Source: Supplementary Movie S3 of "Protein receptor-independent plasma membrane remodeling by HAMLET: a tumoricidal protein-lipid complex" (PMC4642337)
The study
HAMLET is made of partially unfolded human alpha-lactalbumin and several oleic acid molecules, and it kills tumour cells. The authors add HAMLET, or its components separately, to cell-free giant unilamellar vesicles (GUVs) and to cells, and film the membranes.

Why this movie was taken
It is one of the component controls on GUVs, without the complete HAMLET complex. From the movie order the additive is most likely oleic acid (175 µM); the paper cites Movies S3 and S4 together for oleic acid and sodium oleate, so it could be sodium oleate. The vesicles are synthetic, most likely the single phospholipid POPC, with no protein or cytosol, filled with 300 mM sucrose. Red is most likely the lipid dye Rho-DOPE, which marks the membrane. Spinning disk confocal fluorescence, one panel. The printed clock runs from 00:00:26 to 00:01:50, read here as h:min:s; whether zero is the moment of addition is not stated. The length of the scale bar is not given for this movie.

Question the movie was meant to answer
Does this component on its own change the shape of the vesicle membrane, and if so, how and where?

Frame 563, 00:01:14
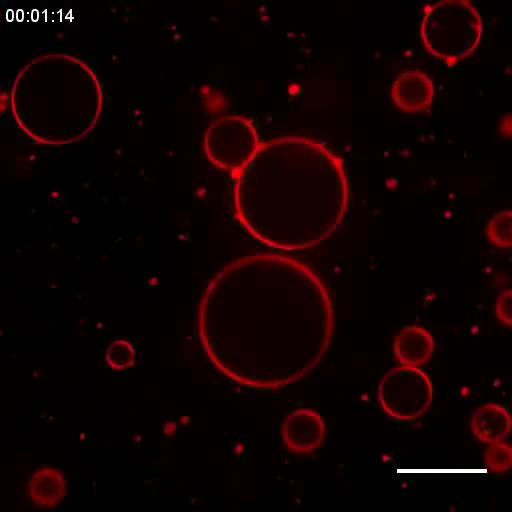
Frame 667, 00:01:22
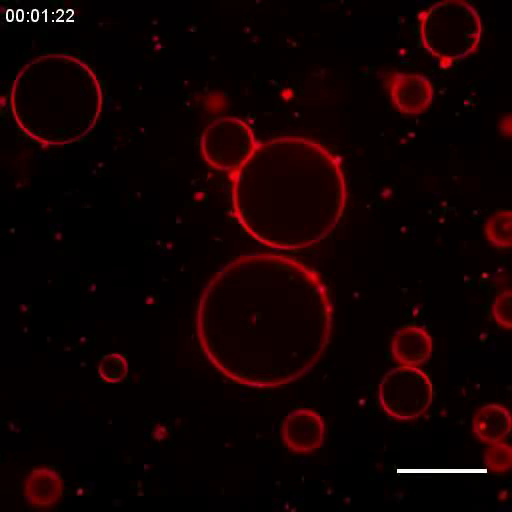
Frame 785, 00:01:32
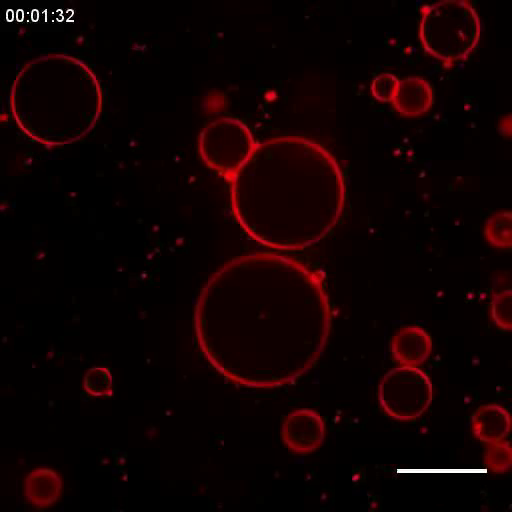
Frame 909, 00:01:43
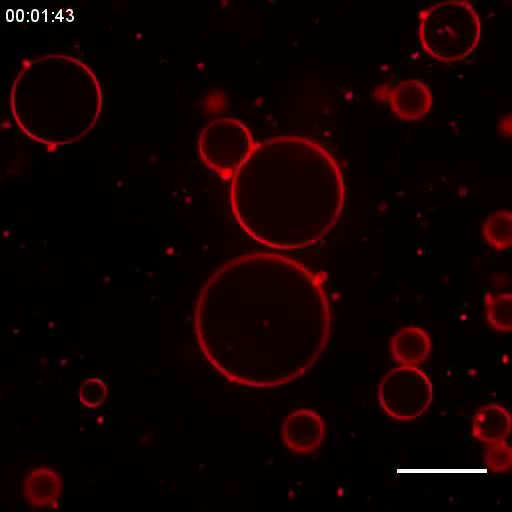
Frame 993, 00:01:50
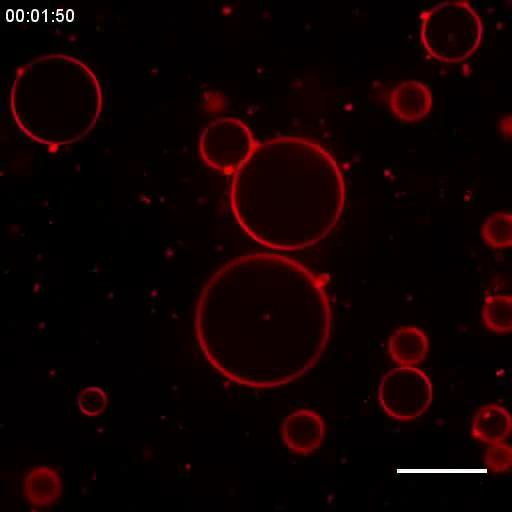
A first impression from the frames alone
A rim-rooted lumenal spur slides along the membrane, lengthens, parts from the rim and later looks like more than one thread. Seen: a spur joined to the right rim from about 1:07 slides down it and lengthens. By about 1:30 it lies apart from the rim, and around 1:42 it looks like two or more short threads before shrinking to a point. Known: tube bases can slide in a fluid bilayer, and an amphiphile adding area only to the outer leaflet should favour outward, not inward, bending. Inference: this could be an inward nanotube that breaks or tilts out of section, which would need flipped fatty acid, lost volume or pre-existing inward curvature. A lipid strand trapped in the lumen and stuck to the inner leaflet remains possible. The change from one to several threads is the least explained part and could mean scission or a folded tube crossing the section twice.

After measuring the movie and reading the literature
Inner membrane thread slides, then leaves the rim
In one artificial lipid bubble, most likely treated with oleic acid, a short thread on the inner wall slid along it for about 23 seconds, lost visible contact and wandered to the middle; the paper already reports such inner tubes, and the apparent splitting looks like a second, separate object.

What cannot be tested comes first: there is no vehicle-only movie, z-stack, outside dye or bleaching experiment in these files. Whether oleic acid caused the spur, whether it is a tube, and whether it is cut free are therefore inference.

What is seen is one event in one vesicle. A spur appears at the inner right rim of the upper-right vesicle near frame 469-481. In 138 of 138 kept frames from 481 to 755 it cannot be resolved from the rim; in 45 of 45 from 781 to 869 a gap at or near empty-lumen level separates them. Before parting it moves about 59 degrees along the rim while two outer beads stay put. Nine of 13 successive steps go the same way, so a biased random walk fits as well as directed movement. The spur lengthens overall but retracts around frames 631-671. Its summed signal is steady across parting and then falls by about a third by frame 811, so focus or tilt matters.

The change from one to several threads is better read as two objects. Faint objects sit on the left of the lumen while the spur is still on or near the right rim, and one approaches it at frames 891-921 before leaving the section. A folded tube is not excluded.

Elongated lumenal objects appear in 0 of 56 early sampled frames of this vesicle and 46% of 59 late ones, but two scored neighbours show none in 100 frames each, and small round objects may be present early. In S4, most likely oleate, threads are abundant, with two similar rim-to-lumen passages in one small vesicle. In S2, alpha-lactalbumin, the one scorable vesicle gives 0 of 83; two others were excluded because glare from saturated lipid triggered the detector.

An inward tubule or bud chain with a mobile base is the best reading, about 70%; a trapped strand that stuck and came loose is the main rival, about 25%. Scission against tilt is undecided.

The source paper already says oleic acid and oleate produce internal tubules or invaginations, citing this movie, and Fig 2D shows them. Fig 3 shows oleic acid on cells only. Inward tubes and buds are known from other vesicle work. What is left is the time course of a single example, of low interest unless scission is shown by z-stacks with an outside dye.

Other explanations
1. Trapped lipid strand or small vesicle already inside, adhering to the inner leaflet then released, ~25%. For: lumenal specks occur in S2 and in a corner vesicle of the untreated panel; small objects occasionally flagged in this vesicle early; it slides, parts and tumbles as a free body would. Against: no elongated object in 56 early sampled frames; threads become abundant in S4.
2. Rigid vesicle rotation carrying a fixed spur, <5%. Against: outer beads stay; beads are themselves mobile, so this is not absolute.
3. One spur cut into several threads, ~5%. Against: separate left-side objects seen earlier.
4. Folded tube crossing the section twice, ~10%, for frames 901-921; not excluded.
5. Sugar asymmetry or osmotic change as contributing cause, ~20%; overlaps with the main reading. Inward structures are known in comparable preparations (PMC6081385, PMC10859933). No vehicle movie.
6. Compression artefact, <3%: contrast several times lumen over 138 kept frames.

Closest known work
Nearest: PMC4642337 (source, opened), which reports the same class of internal tubules from this movie; left over is only the time course of one tubule.
PMC6081385 (opened passages): inward nanotubes in electroformed DOPC/DOPG GUVs from leaflet asymmetry on deflation; different cause; pure DOPC showed no inward preference.
PMC10859933 (opened passages): inward spherical buds in sucrose-filled GUVs under osmotic stress, and a test of whether they detach; buds not threads, no oleate.
PMC2826418 (opened passages): oleic acid alone gave no detectable morphological change in their vesicles; differs from S3.
PMC9224789 (opened passages): review; oleate micelles with POPC vesicles give growth and division; no inward thread tracked in the passages read.
PMC10598287 (abstract only): lysolipid asymmetry relaxed by budding.
Refs 28-29 of the source were not found in the searches, so whether they describe sliding or parting is unknown.

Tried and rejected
Rigid rotation. Splitting of one spur. Monotonic lengthening: fails, tip retracts around 631-671. Conserved spur signal as proof of intact release: holds only across parting, falls by about a third by 811. Spearman p-value: not used, autocorrelated; replaced by 13 steps. Detector in a check dropped for rim glow; a check returned no output; in a check two S2 vesicles beside saturated lipid flagged 75% and 100% elongated. The images show only round specks and glare there, so I excluded them after seeing the result; kept as stated, S2 rests on one vesicle. Refs 28-29 not found.

